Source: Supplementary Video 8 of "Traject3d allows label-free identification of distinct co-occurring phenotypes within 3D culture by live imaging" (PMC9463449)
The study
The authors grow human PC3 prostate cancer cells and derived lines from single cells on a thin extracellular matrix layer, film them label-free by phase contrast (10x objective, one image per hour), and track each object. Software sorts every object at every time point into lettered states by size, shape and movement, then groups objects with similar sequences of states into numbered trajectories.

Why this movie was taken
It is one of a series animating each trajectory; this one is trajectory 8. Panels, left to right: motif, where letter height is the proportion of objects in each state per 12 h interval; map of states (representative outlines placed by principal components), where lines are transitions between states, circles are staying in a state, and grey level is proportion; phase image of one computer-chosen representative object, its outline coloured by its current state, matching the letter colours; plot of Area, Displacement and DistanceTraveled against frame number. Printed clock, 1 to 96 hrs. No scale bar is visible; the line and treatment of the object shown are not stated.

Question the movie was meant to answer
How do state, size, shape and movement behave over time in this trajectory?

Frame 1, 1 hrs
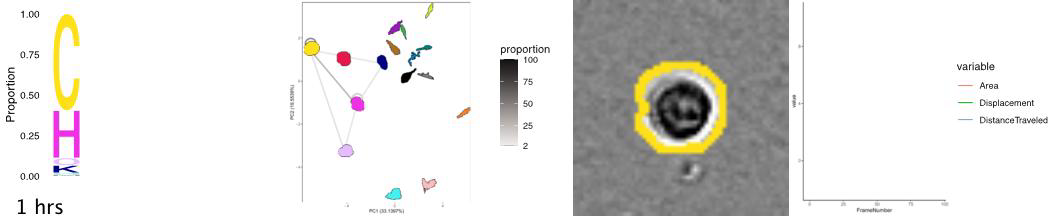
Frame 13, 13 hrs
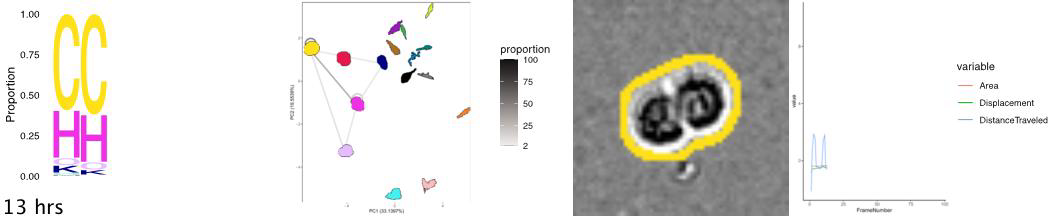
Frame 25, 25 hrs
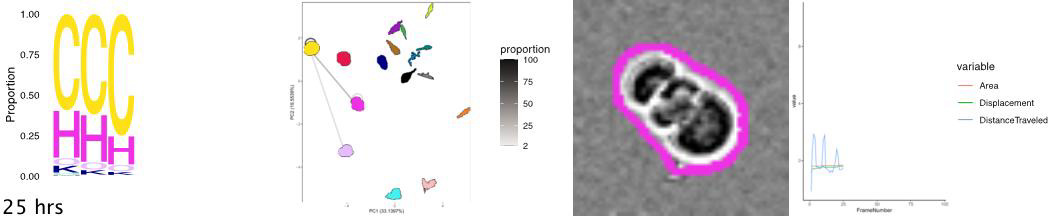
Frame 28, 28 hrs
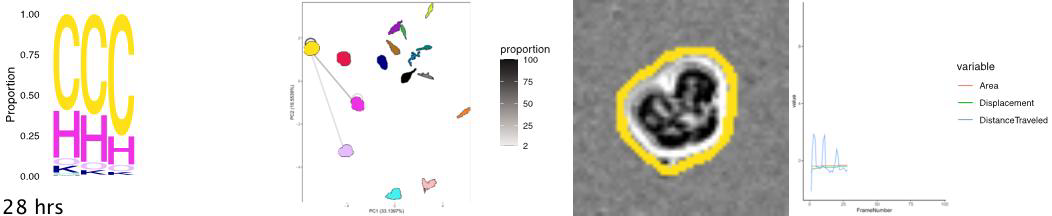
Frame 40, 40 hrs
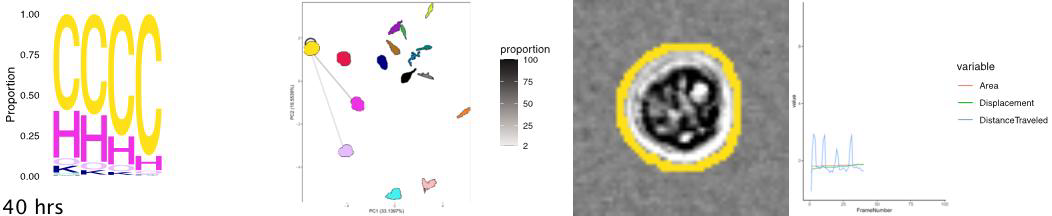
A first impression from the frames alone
State H rises and falls with the shared DistanceTraveled spikes, so some C–H switching may be an imaging-jump artefact. Seen: DistanceTraveled spikes sit near 3, 11, 20, 31, 73, 76–77 and 92 h, with a quiet stretch from about 37 to 72 h. Across the trajectory, H is largest in the early intervals that contain spikes, smallest in the spike-free ones (about 37–72 h), and rises again from 73 h when spikes return. In the representative, four of the seven H hours recorded in the notes (3, 4, 11, 21) fall within about an hour of a spike. Background: states are sorted partly by movement. The notes say the main spikes recur in other trajectories and do not match this object's own shifts. Inference: a frame-wide jump could push objects over the C/H boundary, so the early decline and late return of H need not be wholly biological. Against it: H at 8, 14 and 25 h has no spike, the object stays C at 31 h and after 73 h despite spikes, and drawn-out pairs explain H without movement. The match rests on few intervals and may be coincidence.

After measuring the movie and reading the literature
Shared movement spikes do not explain state H
Different groups of cell clusters seem to travel further at the same hours, perhaps because the imaged field shifted, but in most groups examined these spikes do not match when clusters are labelled slightly elongated rather than round.

The direct tests of this idea (registering raw fields, and re-calling states without movement) could not be run, because raw frames and track tables are not available. The verdict rests on indirect evidence.

In trajectory 8, clusters are mostly in state C (round), with some in H (slightly elongated) early and late. The first reader saw that H is commonest when mean distance travelled spikes.

The spikes are there. Those at 11, 31 and 77 h are detected in 6 of 6 movies, the others in 3 to 5 of 6, and travel roughly doubles in trajectory 8. The listed pipeline has no alignment step, and field jitter is documented for an Incucyte without a lock-plate. A technical shift is likely, but no shift was seen: crops are centred on the object.

The link to H holds in 2 of 6 trajectories (8 and 11) and fails in 4 of 6 (1, 7, 9, 14). With eight intervals each, no single correlation is strong. Trajectory 15, by eye, has most H in the quiet hours. In the one representative, four of seven H hours lie near a spike, as do nine of 25 available hours (P=0.18). Its H hours are mostly those with drawn-out lobes (aspect ratio AUC 0.96), though five C hours are as elongated. The hourly state map shows no stripes at spike hours in trajectory 8, by eye and without a positive control. C and H share a distance-travelled colour bin and differ in shape moments.

The U-shape has other possible sources, all inferred. Trajectories are clusters of state sequences, so early H partly defines this group. The state map ends at 76 h, after which groups may relax: the leading state falls in 5 of 5 measured groups. Against that, part of the fall is present by 73-84 h, trajectory 1's H was already declining, and C falls across PC3 from about 58 h, so real change is equally possible.

Against my reading: trajectories 8 and 11 do match the spikes, and PC3 H bumps near 45 and 77 h coincide with trace bumps, while 11, 20 and 31 h show no clear effect. A small single-hour effect remains open. The authors admit tracking faults can affect motility features, and a referee distrusted motility-based states. Figures 1 and 3-6 and Supplementary Fig. 12 were not opened.

Verdict: shared spikes confirmed, cause untested; H as their product not supported.

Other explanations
A. Spikes push objects over the C/H boundary. For: T8 and T11 (2 of 6); movement is in the classifier; Fig. 2d has H bumps near 45 h (with a C dip) and 77 h. Against: 4 of 6 trajectories; T15, by eye, has most H in the quiet hours; no clear Fig. 2d H rise at 11, 20 or 31 h; no stripes by eye. About 7% as the main cause of the T8 H profile; about 20% for a small single-hour effect.
B. Focus or segmentation disturbance changing centroid and outline together. For: the 45 h C dip. Against: the 89 h H bump has no matching spike. About 10% as a minor part; untested.
C. Biology: paired lobes merge and round up early, late outgrowth distorts outlines. For: seen in 1 of 1 T8 representative for the early part. Late part unsupported there: it stays C after 25 h. About 70% as a contributor; compatible with the best explanation.
D. Spikes are a synchronised cell response (feeding, temperature). For: also shared in time. Against: no clear Area or Displacement step is visible at those hours, but those traces are too flat to be decisive. About 15%.

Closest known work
Nearest opened: PMC11355451 (passages). Serial multi-sample imaging, including an Incucyte SX1 without an image lock-plate, gives frame-to-frame field jitter that must be removed before measuring cell movement. Same: instrument family and the warning. Differs: other cells, periodic jitter, no state calling. 
PMC9463449 (source, opened): plots spikes and motifs, does not connect them in the passages read. 
PMC11213520 cellPLATO and PMC12052403 CellRomeR: abstracts only; cluster by shape and motility. 
Left as new: only that the spikes share hours across these six trajectories, a data-quality note.

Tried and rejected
Centroid steps as a jump detector: invalid, crop object-centred. Debris template matching: scores fall when the outline covers the debris. First motif reading mixed similar yellows; Video 7 C values in a check still include state I and are not used. Absolute Z-score of spikes: axis digits unreadable. Earlier wording that all spikes recur in all six movies was too wide and has been narrowed.

